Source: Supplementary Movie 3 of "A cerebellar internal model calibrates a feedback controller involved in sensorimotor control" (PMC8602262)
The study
The authors show head-restrained 6–8 dpf zebrafish larvae a forward-moving grating, which evokes swimming in bouts (the optomotor response). Tail movements are tracked and control the grating, so visual feedback can be altered. They study how behaviour and brain activity relate to this feedback.

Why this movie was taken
It shows the fluorescence recorded during one entire one-hour whole-brain experiment. The larva carries the calcium sensor GCaMP6s in all neurons (elavl3:GCaMP6s, nacre background); fluorescence rises with calcium. In the general protocol, 30 s trials have 15 s of grating motion at 10 mm/s, with 7.5 s of static grating before and after. Volumes were taken at about 1.5 Hz (2 Hz is also stated), with planes 7 µm apart. The file shows one panel: a grey image with a purple-to-yellow overlay, presumably the fluorescence change; the colour scale is not explained. No clock, scale bar, stimulus or tail trace is visible in the frames seen. Playback speed, plane depth, orientation and exact protocol are not given.

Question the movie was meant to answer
Where and when does fluorescence change in the brain over the whole experiment?

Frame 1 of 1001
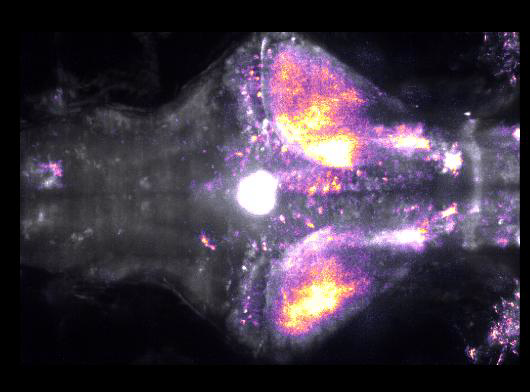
A larval zebrafish turns forward visual motion into swimming: retinal ganglion cells carry the grating signal to the tectum and pretectum, pretectal neurons extract its direction, and midbrain and hindbrain motor centres drive the tail. Because each bout normally slows the optic flow, the fish can compare the feedback it receives with what it expects; in other work the cerebellum helps with this adjustment. The experiment asks how activity across this loop follows visual drive, swimming and altered feedback. GCaMP6s reports calcium in cell bodies and neuropil, and its slow decay blurs individual bouts.

The anatomy suggests that the paired wide lobes are the optic tecta, with the forebrain tapering between the eyes and the hindbrain at the opposite, grey end. Signal is already strong in both tectal neuropils, unevenly within and between sides, and in paired neuropil toward the forebrain, probably thalamic or pretectal. Scattered somata light up along the tectal margin and near the midline, while most of the hindbrain shows little signal. The round midline body may be the interpeduncular nucleus, but it is saturated, so its brightness may not mean activity. Visual input, possibly including the imaging light, could explain the tectal pattern; one frame cannot link it to grating motion or swimming.

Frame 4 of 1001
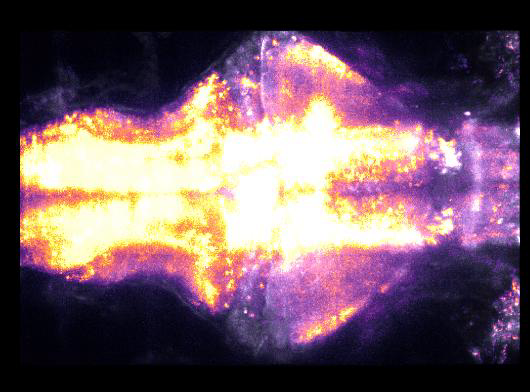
The larva's brain switches from a visually dominated pattern to a near-global burst centred on its motor regions. The first tectal response is transient: by frame 3 both tectal neuropils have fallen almost to baseline. One frame later calcium is high along both sides of the hindbrain, through the midbrain tegmentum and toward the forebrain, while most tectal neuropil rises only moderately, strongest at its outer edges.

This distribution fits a strong motor command, probably vigorous swimming or a struggle, in which reticulospinal neurons and hindbrain premotor circuits fire together and copies of the command and sensory feedback recruit other areas. Brain landmarks stay aligned, so displacement alone is an unlikely cause, but scattered light probably widens the signal. Saturation hides where it began, and without a tail or stimulus trace its trigger is unknown.

The round midline body stayed bright while its surroundings were quiet, so its brightness is largely baseline fluorescence.

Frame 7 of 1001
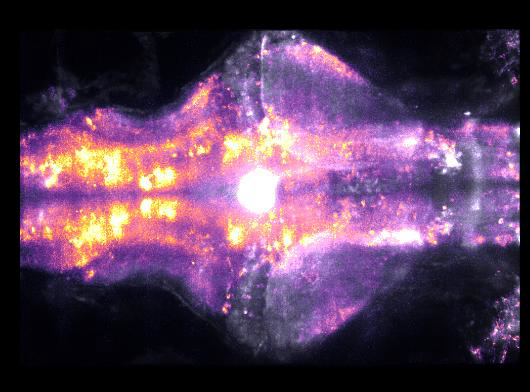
The brain-wide burst subsides and leaves a patterned hindbrain state. Calcium falls in nearly every region, and the saturated hindbrain resolves into mirror-paired clusters: compact ones flanking the midline rostrally and broader, more lateral ones caudally, with a quiet midline strip between them. Activity also remains in smaller groups at the midbrain-hindbrain junction, while most tectal neuropil is again low except along its outer edges.

Uniform sensor decay would leave the most strongly driven cells bright longest, so these clusters may mark the core of the earlier burst. They could instead be firing still, through ongoing swimming or through recurrent hindbrain circuits that hold activity between bouts. The rostral pairs lie roughly where other work places clusters that bias turn direction, but those alternate between sides; here both sides are active together, which fits a shared, probably forward-swimming, drive better. Saturation at the peak and the missing tail trace leave these alternatives open.

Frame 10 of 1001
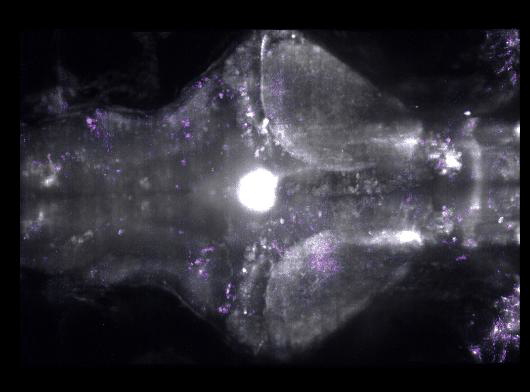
The hindbrain motor network has returned to rest, and it did so abruptly. The mirror-paired clusters were still bright at frame 7 but fell to baseline together, with the midbrain, within the next two frames, and they remain quiet now, leaving mostly dim resting fluorescence. Such synchronous loss suggests that a shared drive ended, probably with the swimming episode, rather than each group running down separately.

The drop also weakens the earlier idea that the frame 7 clusters were only leftover sensor signal. Two frames, about 7 s if the frames divide the hour evenly, were enough to clear nearly all of the frame 7 signal, yet the two frames from 5 to 7 left more than half of the hindbrain rise standing. Continued or renewed firing until about frame 7 is therefore more likely. Persistent hindbrain activity, if present, did not outlast the next frames.

What remains is sparse: small groups of cells at the lateral hindbrain margins, and a weak patch in one tectal neuropil. That patch could be local, retinotopic visual input or spontaneous tectal activity.

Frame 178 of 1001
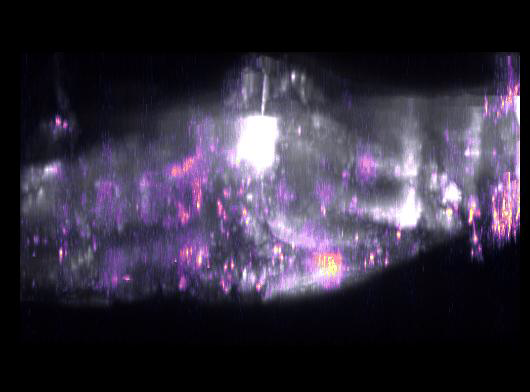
The larva's hindbrain motor network is being recruited at a fixed rhythm. Since frame 10 it has risen about once every 8.3 frames, some twenty times; if the frames divide the hour evenly this is 30 s, the trial length, so grating-evoked optomotor swimming is the likeliest drive. The strength varies from cycle to cycle: most rises are moderate, while the one just before this frame, like one two cycles earlier, is near-global.

The volume is now viewed obliquely, so depth separates the circuits. In the latest burst calcium rises first in discrete hindbrain clusters, then saturates the ventral hindbrain and midbrain tegmentum, while the tectum rises only weakly. This fits a reticulospinal and premotor command; the strongest cycles could include struggles. The burst also reaches the dorsal tissue just behind the tectum, probably the cerebellum, which in other work receives motor and feedback signals. It is gone by frame 175.

Now a compact patch in one tectal neuropil is strongly active. It appeared after the burst, as a similar patch did one cycle earlier, and lies at nearly the same rostrocaudal position as the frame 10 patch, so the same assembly may be recurring, driven by local visual input or spontaneously. Weaker hindbrain groups accompany it.

The bright midline body lies away from the dorsal tectum, strengthening the interpeduncular nucleus identification.

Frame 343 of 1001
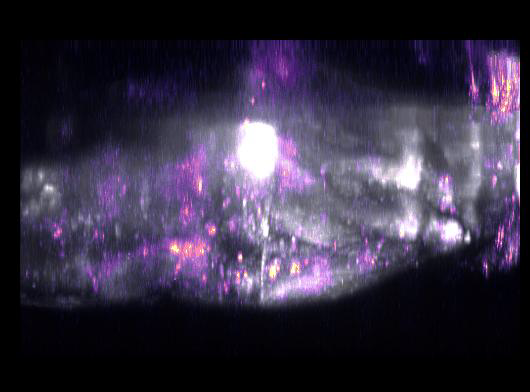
The larva's brain has returned to quiet after another hindbrain burst in the same regular series: since frame 178 the motor regions have kept rising about every 8.35 frames, close to one burst per 30 s trial, with some cycles strong and others weak. The latest cycle separates tectal activity from the motor event. A tectal patch like the one at frame 178 flares at frame 335, with a ventral midbrain cluster just rostral to the midline body, while most of the hindbrain stays quiet. The patch is fading a frame or two later and is weak when the hindbrain fires. If frame 1 starts a trial, frame 335 falls while the grating is still, so this patch fits spontaneous firing or fixed local visual input better than a response to motion.

The ventral midbrain cluster was also active one trial earlier, at frame 327, again in a predicted static phase, and it lights again as the present burst starts. Because a burst follows in almost every trial, its early firing alone does not show that it prepares one. Column-like hindbrain clusters then brighten together over about two frames, probably because shared drive recruits reticulospinal and premotor cells. The burst stays well below the strongest ones, and most of its calcium is gone two frames after the peak.

A dorsal rostral hindbrain patch, perhaps cerebellar, stands out now. It was active before the burst too, and between earlier bursts, so it is not simply residue. Other work describes cerebellar cells that are active at rest and switched off when the grating moves (PMC6134141); this patch could be such a group, but that is a guess.

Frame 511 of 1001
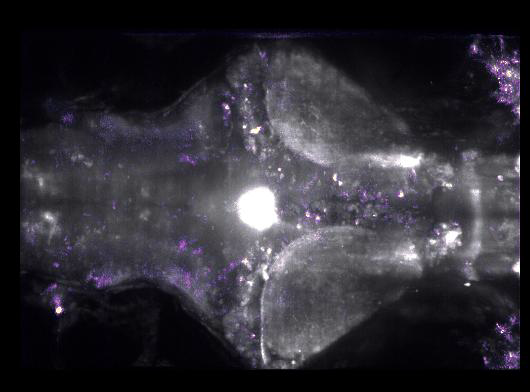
The hindbrain motor network now rests between drive episodes that stay locked to the trial rhythm. Since frame 343 its calcium has again risen about every 8.35 frames, 30 s if the frames divide the hour evenly, and the latest episode, from frame 504 to 507 and gone by frame 508, falls exactly 60 trials after the frame 4-7 one. Grating-evoked optomotor swimming is therefore likelier than spontaneous struggles, although no stimulus or tail trace proves it.

The coupling lapses for a while, however. The hindbrain hardly responds around frame 434 and only weakly in three successive trials between about frames 451 and 469. During this spell large tectal patches flare at frames 441 and 453, so strong tectal activity does not by itself recruit the motor clusters. The fish may have been briefly unresponsive, but whether its tail stopped is not shown. Strong bursts are back by frame 481, so the circuit had not failed.

In the latest episode the same mirror-paired hindbrain clusters and flanking groups at the midbrain-hindbrain junction respond, so the circuit remains recruitable halfway through. The lateral hindbrain margins are already bright by frame 505, alongside the medial clusters, and one side is strongest by frame 507; they may receive motor or swim-feedback signals. Most tectal neuropil stays quiet apart from small patches on one side. Weak lateral hindbrain activity persists between episodes.

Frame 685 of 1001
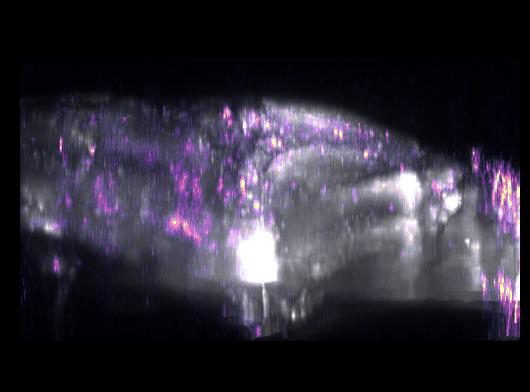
The larva again pairs a tectal event with hindbrain drive, but this episode is more restrained than its neighbours in the series. Since frame 511 the hindbrain has kept its rhythm of one rise per 8.3 frames, almost all of them clear; only the cycle near frame 634 to 640 nearly failed. In the latest cycle the oblique side view shows calcium flooding one deep, compact territory of tectal neuropil at frame 679, with weaker signal dorsally and along the ventral forebrain. By frame 681 the tectum is nearly dark, while discrete ventral hindbrain clusters, probably reticulospinal or premotor, peak; by frame 683 they have faded. The smaller recruitment may mean weaker swimming, but without a tail trace this is a guess.

Frame 679 falls 81 trials after the frame 4 onset, so the tectal flare fits the predicted motion epoch. That allows visual drive for this patch, although other patches, at frames 10, 517 and 519 for example, fell in predicted static phases.

Now the tectum is quiet, yet a hindbrain group behind the midline body, dim at frame 683, has brightened again. Groups in this area, with others more dorsally, were also active at frames 669 and 675, while the main motor clusters were quiet and the grating was probably still. This suggests renewed firing between stimuli, spontaneous or internally sustained, rather than leftover calcium.

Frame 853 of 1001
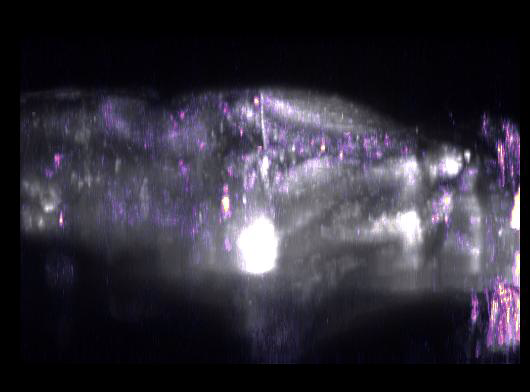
The larva's hindbrain is quiet again after another strong burst, so its motor network can still be fully recruited late in the hour. Since frame 685 every trial has brought a clear hindbrain rise, still spaced by 8.3 frames and no smaller overall than before; the restrained episode near frame 681 was therefore trial-to-trial variation, not progressive fatigue or bleaching. The frame 847 burst falls within the predicted motion epoch. Tectal patches remain less tied to the trial: at frame 693 two large ones flare in a predicted static phase while the hindbrain is quiet.

A ventral midbrain cluster just rostral to the midline body, absent at frame 843, is weakly active at frame 845, within about a second of predicted motion onset, and a similar signal accompanies a tectal patch at frame 837. Here visual drive fits as well as preparation or arousal.

By frame 849 most calcium has gone, but a hindbrain column and an adjoining ventral group outlast it, perhaps because the same premotor cells are still driven. Weaker dorsal rostral hindbrain activity, possibly cerebellar, rebounds at frame 851 and then fades.

A very small spot, perhaps a few cells, just dorsocaudal to the midline body stays bright from frame 849 until now, outlasting the motor clusters and probably the sensor's decay. It might belong to the dorsal raphe, which in other work holds swim-related activity, but position alone cannot identify it.

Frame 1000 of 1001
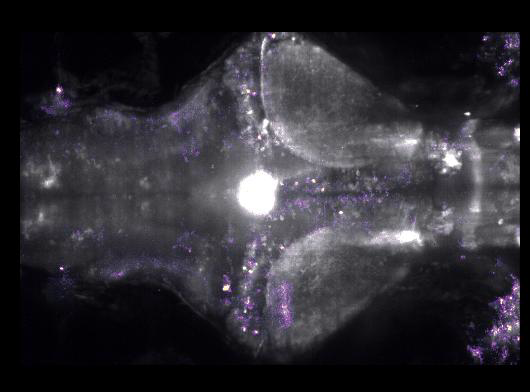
The hindbrain motor network completes its last activity cycle as the hour ends, then returns to rest. Since frame 853 the cycles have kept coming every 8.3 frames, one per trial, so the drive that sets them has not slipped or faded. Both tectal neuropils are active at frame 995 while the hindbrain is quiet. By frame 997 the mirror-paired medial hindbrain clusters and the groups at the midbrain-hindbrain junction fire strongly, probably as shared grating drive recruits premotor and reticulospinal cells. By frame 999 these have weakened while both lateral hindbrain margins stay active, and nearly all of it is gone one frame later. In this cycle the lateral hindbrain outlasts the medial clusters, but in several others of this stretch, such as frames 947 to 949 and 987 to 991, the two fall together. The lag is therefore not a fixed property of the circuit and cannot by itself argue for integration or feedback; co-activation by one drive explains most cycles.

If frames divide the hour evenly, frame 995 falls just after predicted motion onset, 997 mid-epoch and 999 near its end. The tectum is looser: a caudal patch that burns through frames 987 to 989 is still present at frame 993, and the opposite caudal patch from frame 995 is present again now, in a predicted static phase. I would therefore soften my frame 685 view that motion may drive these patches; spontaneous assembly firing probably contributes.

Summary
The larva turns forward visual motion into swimming through the retina, tectum and pretectum, and hindbrain motor circuits. Across the hour its hindbrain and midbrain tegmentum rise and fall in a strikingly regular series: one episode every 8.34 frames, about 120 in all. Spreading one hour over 1001 frames gives about 3.6 s per frame and hence 30 s per cycle, the trial length. The timing drifts by less than half a frame from start to end. The rise begins about 12 s into each cycle, peaks near 18 s and is over by about 27 s, as expected for motion from 7.5 to 22.5 s plus swim latency and sensor decay. Both tectal neuropils are active alone at frame 1, before predicted motion, perhaps because the blue imaging light or the display appeared. The first hindbrain burst (frames 4–7) is the strongest. Later ones vary but show no decline, and a short lapse with four weak responses falls between frames 434 and 469.

Shared motor drive, probably grating-evoked swimming, best explains the synchronous hindbrain cycles; some of the largest could include struggles. Tectal patches flare more independently. The kymograph's vertical striping repeats with the trials, while its broad arcs come from the rotating view.

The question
The movie answers much of it. Where: paired medial hindbrain clusters, midbrain-hindbrain junction groups and lateral hindbrain (frames 4–7, 504–507, 997–999); tectal neuropil (1, 178, 453, 679, 693, 995); and smaller ventral midbrain and possible cerebellar groups (327–343, 845–851). When: the hindbrain responds clearly in 113 of 120 predicted trials and is almost silent between them.

It does not show which changes follow motion, swimming or altered feedback, because stimulus and tail traces are missing and the grating phase is inferred from the protocol. The study's Movie 2 shows the expected order in one trial: a tectal signal rises with grating motion and a medial hindbrain signal only with the first bout, about 4.5 s later. Saturation hides where the largest episodes begin, and the rotating projection superimposes depths and prevents fair comparison of amplitudes between views.

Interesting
The motor response lapses around frames 434–469 while large tectal patches flare (441, 453), then recovers fully by frame 481. The fish may have briefly disengaged, or swum without strong drive. I am confident of the lapse, not of its cause. Tail tracking aligned to these trials would settle it.

Compact tectal patches flare while the hindbrain is quiet and the grating probably still (frames 10, 178, 517, 693, 1000). They resemble the spontaneous tectal assemblies of other work, which persist after the eyes are removed (PMC6021757), but local visual input is possible. I am confident they occur, but not that the same cells recur. Imaging in darkness, with infrared two-photon excitation, and in eyeless fish would test this.

Lateral and dorsal rostral hindbrain, perhaps cerebellum, stays weakly active between bursts (frames 343, 503, 675, 851). Other work finds cerebellar cells that switch off when the grating moves (PMC6134141). Lateral activity sometimes outlasts the medial clusters (997–999), but not consistently across trials. Single-plane recordings without saturation, with open-loop gratings in paralysed fish, would separate resting, visual and feedback signals.

